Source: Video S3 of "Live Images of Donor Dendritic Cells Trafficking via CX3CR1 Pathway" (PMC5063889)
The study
The authors test an intravital imaging tool for following donor dendritic cells after heart transplantation in mice. Hearts from CX3CR1-GFP/+ donors (B6 background) are transplanted into the abdomen of fully mismatched BALB/c recipients, and imaged at 3, 24 and 72 h under isoflurane anaesthesia.

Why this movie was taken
It is one of several recordings of the beating cardiac graft at 72 h after transplant. Green is GFP driven by the CX3CR1 promoter, marking donor CX3CR1-expressing cells, which the authors treat as donor dendritic cells. Red is presumably the TAMRA-dextran injected intravenously as a blood-pool tracer; the paper does not state the colour. Single panel, from a custom video-rate confocal microscope with a 1 mm gradient-index lens probe; suction around the probe tip reduces heartbeat motion, but some may remain. Imaging depth is up to about 100 µm. No clock or scale bar is visible in the supplied frames; frame interval and recording length are not stated.

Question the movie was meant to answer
Where are the GFP-positive cells in the graft relative to the red signal, and do their position or shape change during the recording?

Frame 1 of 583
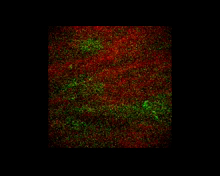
The grafted heart still carries donor CX3CR1-expressing myeloid cells three days after transplantation, visible here as a few compact GFP-positive bodies among broader, dimmer patches. Because only donor cells carry the reporter, the BALB/c host's infiltrating leukocytes go unseen. The authors treat the GFP cells as dendritic cells, although in mouse heart CX3CR1 also marks resident macrophages and monocytes, so the signal alone cannot settle identity. Such cells normally sit in the interstitium between cardiomyocytes and capillaries, sampling antigen; after transplantation, donor dendritic cells can leave and present mismatched MHC to host T cells, helping start rejection.

The presumed dextran tracer forms broad, slanting bands, probably perfused microvessels running along the muscle fibres, though individual vessel walls are not resolved and leakage from an injured, inflamed graft could also spread it. Most GFP signal lies in tracer-poor zones or along their borders, which fits cells outside the main blood spaces. The brightest cell body has a short, elongated GFP structure beside it, either a process or a second cell. The diffuse patches may be cells out of focus or tissue autofluorescence. The recording can now test whether these cells hold their places, crawl or reshape, provided that heartbeat shifts, which move everything together, are separated from true migration.

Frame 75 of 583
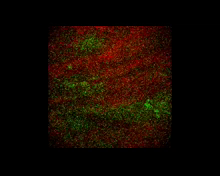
The donor GFP-positive cells mostly stay put over this interval: the brightest body and its elongated neighbour remain side by side, and the broader GFP patches keep their places relative to the tracer bands. Their outlines vary from frame to frame without a lasting trend, so neither crawling nor process extension can be claimed for them. This fits tissue-anchored interstitial myeloid cells, but with an unknown frame interval the span may simply be too short to reveal migration, since dendritic cells elsewhere typically crawl only micrometres per minute.

One small GFP body is an exception to the tracer-poor pattern. It sits within a tracer-rich band and flickers between frames without leaving, so it is not a cell carried along by blood flow. It does inch along the band by about a quarter of its own width, while other sharp GFP spots barely shift. That hints at slow creeping, though a gradual change of focus could mimic so small a step. It could be a perivascular cell, a process reaching a vessel, or a leukocyte adhering inside one; its flicker probably reflects noise or heartbeat-driven focus shifts rather than changing reporter expression.

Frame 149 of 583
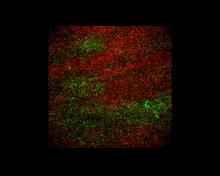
Most donor GFP-positive cells still hold their places, with no net crawling or lasting change of shape. The brightest body and its elongated neighbour keep their spacing, but a faint GFP bridge joins them at times and then drops out again. This slightly favours one cell with a process, whose thin cytoplasm would hold little GFP and easily sink into noise or leave focus as the heart beats. Two touching cells would look much the same, and the bridge comes and goes too irregularly to count as a process extending or retracting.

The small GFP body in the tracer-rich band creeps on in the same direction as before, along the band, and is now almost half its own width from where it started. Other GFP spots hardly shift, so the creep is probably real but very slow. This fits a perivascular or firmly adherent cell, not one rolling along a vessel. The tracer bands brighten and dim in patches without steadily spreading into the GFP-rich zones, so there is no sign of progressive leakage over this interval, though earlier leakage remains possible.

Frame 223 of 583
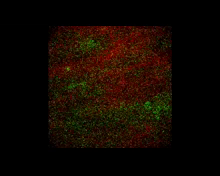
The graft probably shifts in depth under the probe and then back past its starting level, so different layers of donor myeloid cells pass through focus; I see no sign that the cells migrate. First the tracer brightens by about 15% while the small GFP body in its band fades to about a quarter of its contrast, and a small GFP spot below the nearest broad patch sharpens. Some ten to twenty frames later this reverses: the tracer falls by more than a quarter from its peak, the diffuse GFP haze dims with it, and the small body returns brighter than before at the same site. A surge and drop in perfusion could change the tracer, but would not hide and restore a GFP-positive cell.

In the new view, broad patches show smaller, denser bodies within them, which favours out-of-focus GFP-positive cells over pure autofluorescence, at least in part. The brightest body now looks rounder, and its elongated neighbour breaks into several spots, so my earlier leaning toward one cell with a process is weaker: a small cluster of cells fits equally well. The small body's slow creep along the band has levelled off, about half its own width from its first position, still consistent with a perivascular or adherent cell.

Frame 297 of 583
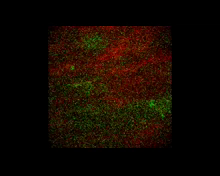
The graft tissue slides slightly under the probe near the end of this interval and carries its donor myeloid cells along; the cells themselves do not appear to crawl. The brightest GFP body, the spots beside it and the small body at the tracer-rich band all move together, by a similar distance in the same direction, while keeping their spacing. Independently migrating cells would not move in step like this, so the small body's displacement is no evidence for travel along a vessel, and it still behaves like a perivascular or adherent cell.

The brightest body loses its round outline, turns diffuse, then looks compact again, which probably reflects passage through focus as the heart moves. The spots beside it line up into a string ending in a persistent bright spot, so the cluster reading gains nothing over one elongated cell: both remain open. The tracer bands keep their slanting course, with no sustained spread into GFP-rich zones.

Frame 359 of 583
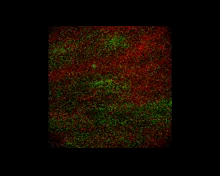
The graft keeps sliding under the probe in one direction, slowing toward the end, and its donor myeloid cells ride along passively. The small GFP body at the tracer-rich band, an elongated GFP structure just below that band and the broad patch above it all travel about a sixth of the field together, with their spacing nearly unchanged. The tracer bands move with them, so the cells are not migrating relative to the vessels. Such a sustained drift is probably slippage or relaxation of the tissue, since contraction alone should move it back and forth.

The slide carries the brightest body's neighbour, then most of the body itself, out of view, so their exit is not emigration, and the one-cell-or-cluster question stays open. Another diffuse GFP patch enters from the opposite side, as tissue not imaged before. The thinner tracer band loses definition while the small body stays visible, which fits a slight focus change better than leakage, though neither is proven.

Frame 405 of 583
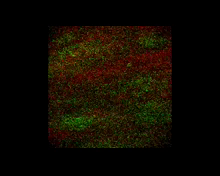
The graft's slow slide nearly stalls, then picks up speed about halfway through the interval, and its donor myeloid cells are again carried passively. The small GFP body and the broad patch above its tracer band each move a little over a quarter of the field in the same direction, keeping their spacing; the looser GFP structure below the band follows. This speed-up therefore belongs to the tissue, probably from renewed slippage under the suction tip, and does not show the cells starting to migrate.

The small body stays with its tracer-rich band despite this large shift, strengthening the perivascular or firmly adherent reading. The elongated structure below breaks into diffuse spots, more likely from changing focus than from a cell rounding up or fragmenting.

A bright, broad GFP patch enters with unimaged tissue, so it is no newly recruited cell. Likewise, much of the tracer-rich area beside the elongated structure slides out of view, so its loss is not evidence of failing perfusion.

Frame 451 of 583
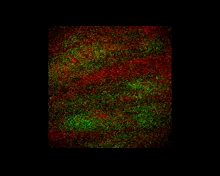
The graft's long slide has largely stopped, and for most of this interval the donor myeloid cells hold their positions. The small GFP body keeps its place in the tracer-rich band, wavering by only about its own width, and the broad patches around it likewise show no directed movement. The earlier drift therefore came from the tissue, and these cells show no crawling of their own once it ends.

Between the last two sampled frames the view changes abruptly. The tracer sharpens into short bright streaks, several GFP patches brighten, and the small body is no longer distinguishable at its site. The patch above the band dims and shifts slightly while the one farthest below stays put, so the tissue probably tilted or changed depth under the probe. A surge in perfusion could brighten the tracer but would not explain the GFP changes. The small body may simply have left focus; detachment into the bloodstream cannot be excluded, but nothing shows it. The streaks are probably individual microvessels within the broader band.

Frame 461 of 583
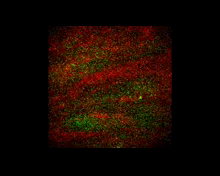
The graft settles into a slightly different focal layer, and its donor myeloid cells show no directed movement there. A compact GFP body comes into view at the end of a short tracer streak and recurs there through the interval, wavering only by about its own width. Because the neighbouring streak sharpens as well, the body has probably entered focus rather than arrived by migration. Its persistence argues against a cell passing in the blood and fits a perivascular or adherent myeloid cell. It lies about a quarter of the field from the small body followed earlier, across the main tracer band's border, so it is almost certainly a different cell.

A second compact GFP spot recurs at a fixed site on the far side of the main tracer band, in a zone where GFP and tracer overlap. It is somewhat fainter, and may be another donor cell against a hazy background. The broad patches keep their places and dim only at the end, as nearby tracer streaks brighten. That is probably another small tilt or depth change as the heart moves; loss of GFP or a cell changing shape is not supported.

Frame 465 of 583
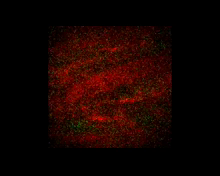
The graft probably continues to tilt or change depth under the probe, moving its donor myeloid cells out of the focal layer while microvessels come in. GFP fades across the field over these few frames, from compact spots and broad patches alike, as the short tracer streaks sharpen. Cells leaving, dying or shutting down the promoter would not fade together this fast, although weaker excitation or detection of GFP alone could look similar.

The compact body at the end of its streak dims in place by more than half and sinks toward the noise, with no sliding along the vessel, so it gives no evidence of detachment. The spot beyond the main tracer band fades later and holds its site, which suggests that it lies slightly nearer the microvessel layer. Small shared shifts of patches and streaks fit tissue motion.

The persisting streaks show that tracer is still present, but not how fast blood flows. A tracer-poor gap above one streak, formerly hazy with GFP, darkens; it may be muscle between vessels.

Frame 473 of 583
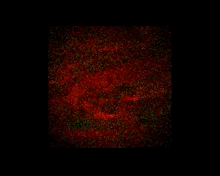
The beating graft rocks back and forth under the probe, and its donor GFP-positive patch rides along passively. The two lower tracer streaks and the GFP patch beneath them shift together along a diagonal, return and shift again, by only two to three percent of the field, while their spacing barely changes. The swing repeats about every three frames, too regular for a crawling cell, which would not reverse in step with nearby vessels. Heartbeat or breathing is the likely cause, though the unknown frame interval prevents naming which. The uppermost streak moves less, so the tissue probably deforms locally instead of sliding as one block.

The GFP patch stays at its tracer-poor site, dim and variable, so the earlier fading was not a complete loss of donor cells from this layer. The compact body beside its streak and the spot beyond the main band remain only as faint traces at their sites, as expected of cells just out of focus. The lower streak now joins a curved tracer path around a darker core, possibly capillaries skirting muscle, revealed by focus and not by new vessel growth.

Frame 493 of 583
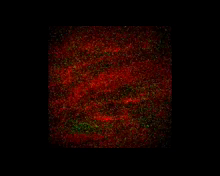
The beating graft keeps rocking under the probe with the same rhythm, then tilts or changes depth near the end, bringing its donor GFP-positive cells partly back into focus. The patch beneath the lower tracer streak stays faint through most of the interval, then brightens, first as a small, denser core and then as a broader, elongated area. This rapid recovery at the same tracer-poor site supports the earlier reading that cells had left focus, not died or lost reporter expression. The compact body at the streak's end and the spot beyond the main band strengthen in the last few frames too, each at its own site. The patch's broadening is too brief and noisy to count as a cell spreading or sending out processes.

The two lower streaks and the patch still move together, jumping one way and then reversing, which shows no crawling. The tissue also slides slowly in the direction of the earlier long drift, by about two percent of the field. Meanwhile the tracer bands become more distinct, and the curved path around a dark core varies from frame to frame but persists, so it is probably a real bend, although vessels overlapping in depth could look similar. A perfusion change could alter the tracer, but would not readily explain the GFP recovery.

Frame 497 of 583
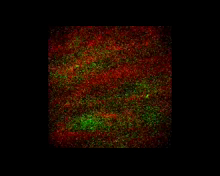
The graft tilts or moves in depth back toward the layer seen before the GFP faded, and its donor myeloid cells return with it. Over a few frames GFP recovers in several places at once: the patch beneath the lower tracer streak, patches farther along the tissue, and a spot beyond the main tracer band. Meanwhile the streaks dim and shorten. Recruitment or renewed promoter activity would hardly be this fast and widespread, though a shift in detection balance could contribute.

A compact body sharpens again at the end of its streak and persists, at the same tissue site as before, so it is very probably the same cell and did not detach into the blood. It comes up while the streak is still partly sharp and the broad patches are only partly restored, which places it between the two in depth. That is compatible with a cell beside the vessel, but does not exclude one adhering inside it.

The patch, streak and compact body still rock together, so no crawling is evident. The patch's larger, brighter area probably reflects focus, not cell spreading.

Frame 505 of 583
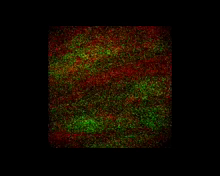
The graft keeps moving through focus in the same direction, bringing its broader GFP-positive patches further into view while the short microvessel streaks sink out of it. GFP strengthens beyond the main tracer band and in both patches farther along the tissue, and the patch beneath the lower streak stays bright. The patches keep their places apart from small back-and-forth shifts, so neither recruitment nor crawling is supported.

The compact body holds its site through the first half, then fades to a faint trace as its streak dims and the patch beside it brightens. Earlier it faded as the streaks sharpened, so it probably lies at a depth between the streaks and the broad patches. That fits a cell beside the vessel better than one inside it, though detachment cannot be strictly excluded.

Beyond the main band, GFP and tracer now overlap widely. With this section thickness, cells stacked over vessels would look the same as cells containing tracer, so uptake cannot be inferred.

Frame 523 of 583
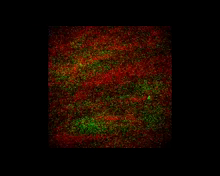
The graft stays near one focal layer for most of this interval, then tilts or changes depth back toward the microvessels, and its donor myeloid cells follow passively. While the broad GFP patches are at their strongest, the small GFP body of the main tracer band shows again, faintly, at the same tissue site where it was followed earlier. It had therefore left focus and not detached into the bloodstream, and it appears only with the layer of the broad patches.

The patches keep their places, with small shared shifts, until the lower tracer streak starts to sharpen. The main tracer band and several streaks then brighten abruptly while most patches dim, the one beneath the lower streak least. A perfusion surge could brighten the tracer, but would not dim GFP or sharpen a cell.

The compact body at the end of its streak stands out strongly during this changeover, in the same niche, while the band's small body sinks away again. Their order fits cells lying at different depths beside or inside microvessels; it does not tell those two positions apart. No cell visibly crawls or changes shape.

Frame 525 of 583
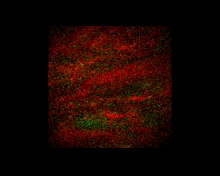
The graft completes its tilt or depth change toward the microvessels, and its donor myeloid cells drop out of focus with the layer they occupy. Over just two frames, GFP fades in nearly every broad patch while the short tracer streaks sharpen, repeating the earlier fading episode. That repetition favours recurring tissue movement over a change in the cells. These shifts of layer come tens of frames apart and unevenly, unlike the rocking every three frames or so, so a single heartbeat or breath is not their likely cause; tissue settling under the suction, or refocusing of the probe, would fit better. The patch beneath the lower streak persists, dimmer, and moves slightly in the same direction as the streak, so the cells there ride passively.

The compact body fades to a weak spot at the end of its streak just as that streak becomes sharpest. This supports a depth between streaks and patches; an adherent intravascular cell still cannot be excluded. Beyond the main tracer band, the small GFP spot brightens to its strongest as the compact body fades, at an unchanged site, probably because it lies closer to the microvessel layer. Overlap with tracer there does not show uptake.

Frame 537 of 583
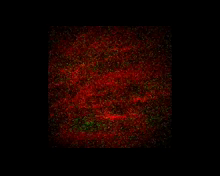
The graft finishes its move toward the microvessel layer and then rocks while sliding slowly onward, leaving its donor myeloid cells dim but still at their sites. GFP fades mainly in the first third of the interval: the compact body at the end of its streak sinks to a trace, and the small spot beyond the main tracer band weakens but remains, neither sliding away along a vessel. The patch beneath the lower streak weakens to a variable, speckled area and then persists, so the cells there are probably at the edge of focus. Its shifting bright core is no larger than the frame-to-frame noise and shows no reshaping.

That patch and its streak shift one way and back together by two to three percent of the field, again fitting heartbeat or breathing, not crawling. The slower slide, a similar distance over the whole interval, carries cells and vessels alike.

The curved tracer path around a dark core returns as GFP dims, though it varies as the streak straightens. Its recurrence whenever this layer is in focus makes a real capillary bend around muscle likelier, though overlapping vessels remain possible.

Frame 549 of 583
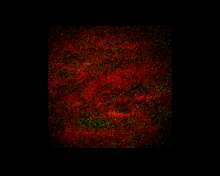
The beating graft keeps rocking within the microvessel layer, and its donor myeloid cells stay dim, at the edge of focus and in place relative to the tissue. The GFP patch and the tracer streak above it shift together along a diagonal, nearly return, then shift again at the end, keeping roughly the same spacing. Cells crawling on their own would not reverse in step with a vessel. Beneath this rocking the tissue slides on by about three percent of the field, taking patch, streaks and main band with it, so the patch's net displacement is not migration. The patch looks more elongated in the last frame, but its outline changes about as much between neighbouring frames, so the cells are not shown to spread.

The curved tracer path around a dark core returns for most of the interval and travels with the streak, while a small tracer spot recurs between its upper end and the main band. This again favours a real capillary bend around muscle, though vessels stacked in depth remain possible. The compact body at the streak's end stays at the limit of detection, and the spot beyond the main band remains faintly at its site.

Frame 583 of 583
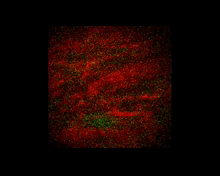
The graft ends the recording still rocking near the microvessel layer, with its donor myeloid cells carried along and showing no crawling. The GFP patch and the tracer streak above it shift together along the same diagonal about every three frames, while the whole tissue slides a few percent of the field further, so their spacing barely changes. The patch is brighter than before from early in the interval, probably because its cells sit slightly nearer focus; its core changes too irregularly to show spreading or process extension.

Two compact bodies return with it. One sits again at the end of its short streak, weak but recurring to the last frames, so its earlier disappearance was loss of focus and not detachment. The other, beyond the main tracer band, flickers from frame to frame but stays at the same tracer-rich site throughout and moves only with the tissue, so it is a persistent donor cell and not a brief arrival; its overlap with tracer still does not prove uptake. The small body of the main band is not seen in this layer.

Across the movie, broad GFP patches lie mainly in tracer-poor tissue and the few compact bodies lie at vessels, and every sizeable displacement is shared with the tissue. This fits anchored interstitial, perivascular or adherent cells, with only one very slow creep along a vessel; true shape change and dendritic-cell identity remain unresolved.

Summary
Donor CX3CR1-expressing myeloid cells persist in the beating graft three days after transplantation. In hearts generally, resident macrophages sit between cardiomyocytes and near endothelium, and CX3CR1-positive monocytes patrol inside vessels [PMC7010807]; donor dendritic cells can also leave and prime host T cells. Neither sampling nor priming is visible here. Frame numbers are the only clock, though the tissue rocks steadily about every 3.4 frames, probably with heartbeat or breathing.

In frames 1–183, compact GFP-positive bodies and diffuse patches mostly hold their places among slanting tracer bands. Around frames 185–210 the focal depth shifts and returns, hiding and restoring one compact body. The tissue then slides under the probe by about half the field, mainly from just before frame 297 to about 405, carrying cells and presumed vessels together; a slower slide continues to the end. Around frames 449–466, focus moves toward a layer of tracer-filled microvessels and GFP fades. GFP recovers across several sites near frames 493–505, stays strong until about 520, then fades by 525–537 and partly recovers after about 548.

These coordinated changes fit tissue motion and focus better than cell migration, death or altered promoter activity.

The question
The movie answers this partly. Most broad GFP patches lie in tracer-poor tissue or along its borders (frames 1, 359, 523), probably interstitial. Three compact bodies lie at tracer-rich structures: one within the main band (frames 1–449, faintly again at about 505–519), one at a streak's end (from about 450 to 583) and one beyond the main band (from about 451 to 583). The last two weaken repeatedly but return at the same tissue sites. The movie cannot separate perivascular from adherent intravascular cells.

Positions change in the field, but every sizeable displacement is shared with nearby tissue. The one exception is tiny: the band's body creeps along it by about half its own width before about frame 170, then stops. Apparent shape changes follow noise and focus. If the rocking is heartbeat, the whole recording lasts well under a minute, and if breathing, a few minutes, so slow migration and reshaping are barely tested.

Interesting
First, the band's body may be a motile cell at rest. A companion recording of the same site, Video S2, shows no body there, but a rounded GFP-positive cell travels along the same band by about a third of the field, toward this site, and then pauses. Video S4 shows a body still near this site. It may be one cell moving in bouts, such as a patrolling monocyte (about 12 µm per minute in microvessels elsewhere [PMC5742122]) or a dendritic cell. My confidence is moderate, because the gap between recordings is unknown. Continuous time-stamped recording, endothelial labelling and staining for CD64, MHC II and Ly6C would help.

Second, broad GFP patches and sharp tracer streaks come into focus alternately (frames 465, 523, 583), and the compact bodies sharpen in a set order between them. Donor cells and microvessels may occupy different depths, though detection balance could contribute. My confidence is moderate; cleared tissue or heartbeat-gated stacks with muscle labelling could test it.

Third, GFP and tracer overlap widely beyond the main band around frames 499–523, where one compact body persists. Some cells might have taken up leaked dextran, but stacking in depth is likelier, so confidence is low. Sorting donor GFP-positive cells and imaging tracer inside them, with uninjected grafts as controls, would distinguish these.

